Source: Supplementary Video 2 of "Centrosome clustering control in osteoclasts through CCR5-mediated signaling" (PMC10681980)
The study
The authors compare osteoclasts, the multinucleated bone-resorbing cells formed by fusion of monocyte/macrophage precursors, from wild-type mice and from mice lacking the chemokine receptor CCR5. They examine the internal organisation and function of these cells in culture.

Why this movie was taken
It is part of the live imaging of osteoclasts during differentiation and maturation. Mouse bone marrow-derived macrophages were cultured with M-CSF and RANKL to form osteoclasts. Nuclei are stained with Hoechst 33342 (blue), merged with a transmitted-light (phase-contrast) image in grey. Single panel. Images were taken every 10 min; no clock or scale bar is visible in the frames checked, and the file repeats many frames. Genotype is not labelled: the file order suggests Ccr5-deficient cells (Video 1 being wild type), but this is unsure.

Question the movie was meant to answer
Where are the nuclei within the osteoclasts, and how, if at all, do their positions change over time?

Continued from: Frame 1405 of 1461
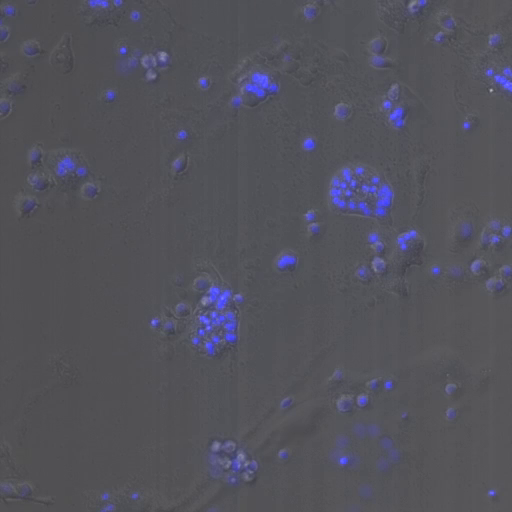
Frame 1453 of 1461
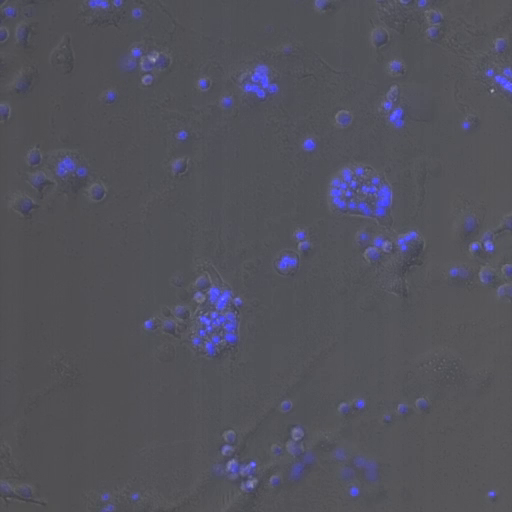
The neighbouring osteoclast keeps retracting, and its right side now seems to be collapsing inward. Its border ridge moves down and left, then becomes almost too faint to trace. A speckled patch stays where the upper right margin had been, probably membrane or adhesive residue left on the substrate as podosomes let go under actomyosin tension.

The neighbour's nuclei move the same way. Their ring opens into an arc, slides down and left, and packs more loosely on one side than the other, so it was a passing arrangement rather than a stable microtubule-organised ring. The nuclei stay broad but brighten by a further 40% or so, while those of the collapsed cell do not. They are probably rounding or stacking in thicker cytoplasm, with early chromatin compaction an alternative, and they have not yet narrowed into small spots. Several compact cells fall into a row and travel with them, suggesting the retracting surface carries some.

The large cell's two main condensed clusters stay fixed. Its upper clump loses its refractile surround and its nuclei separate slightly, perhaps as cytoplasm flattens or breaks down. The lower right body is clearer again, so its earlier fading was probably partly focus.

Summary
An osteoclast shares one cytoplasm among many nuclei, and here that cytoplasm carried them in groups. Each acquired image is held for about ten file frames, so at the stated 10-min interval one file frame is about a minute and the movie spans about 24 h. At frame 1 the large cell held a ring of about twenty nuclei around a granular patch, with others scattered. By 184 (3 h) it had probably fused with two multinucleated neighbours, its nuclear chain had broken into clusters, and the ring held about thirty. From 364 to 973 groups drifted in different, reversible directions, which fits local actomyosin flow with microtubule links, neither labelled. Between 973 and 1063 the left margin tore back and the lower-left groups merged; by 1081 the central band split. By 1144 (19 h) the cell had collapsed around separate nuclear clusters, probably through lost adhesion under tension. Nuclei brightened as each part contracted, and those of the ring had narrowed into small spots by about 1261, suggesting death. The lower-right neighbour stayed spread until it began retracting at 1351, and by 1453 its nuclei were brighter but still broad.

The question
The movie answers this partly. While the cell is spread, its nuclei lie in uneven groups across the cytoplasm: a ring, chains, clusters and singles (frames 1, 391, 781). They are neither evenly spaced nor confined to the edge. In the companion Video 1, probably wild type, many nuclei instead line the margin in rows, with some clusters inside; that cell also retracts late. Positions here change slowly, mostly as sets. Clusters form (184), approach (763), merge (1063) and part (1081), with stable spells between (313). Contraction then packs them into separate clumps (1144), which barely move afterwards (1183 to 1453). The cause remains open, because the cytoskeleton is unlabelled, focus varies and part of the cell's edge lies outside the field. Elsewhere, Ccr5-deficient osteoclasts were larger and deformed more, read as unstable attachment (PMC5738403). With one cell per movie and uncertain genotype, no CCR5 effect can be inferred here.

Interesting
First, the collapsed cell left several separate multinucleated remnants, and by 1453 the clumped singles had their own rounded outline. This could be death by fragmentation, or fission into smaller cells, as reported elsewhere, where some compartments held apoptotic nuclei (PMC3349023, PMC7938889). Condensed nuclei favour death (moderately sure), though nuclei rounding in thick remnants would look similar. Caspase and membrane-integrity dyes, with a membrane reporter, would separate them.

Second, the large cell fused early with two neighbours but abutted the lower-right one for many hours with no nucleus seen crossing. Three osteoclasts then retracted in turn: one beyond the upper-right margin (about 790 to 860), the large cell, and the lower-right neighbour. Mature edges may resist fusion, and loss of a neighbour's contact might destabilise the survivor, but shared ageing of the culture would also explain it. I am unsure of any link. Mixing differently labelled cytoplasms and ablating one cell would test these.

Third, nuclei kept formation while drifting, and some compact cells travelled with them, suggesting bulk flow (moderately sure). Surface beads and labelled organelles would reveal flow, and inhibiting myosin II or depolymerising microtubules would show which force dominates.

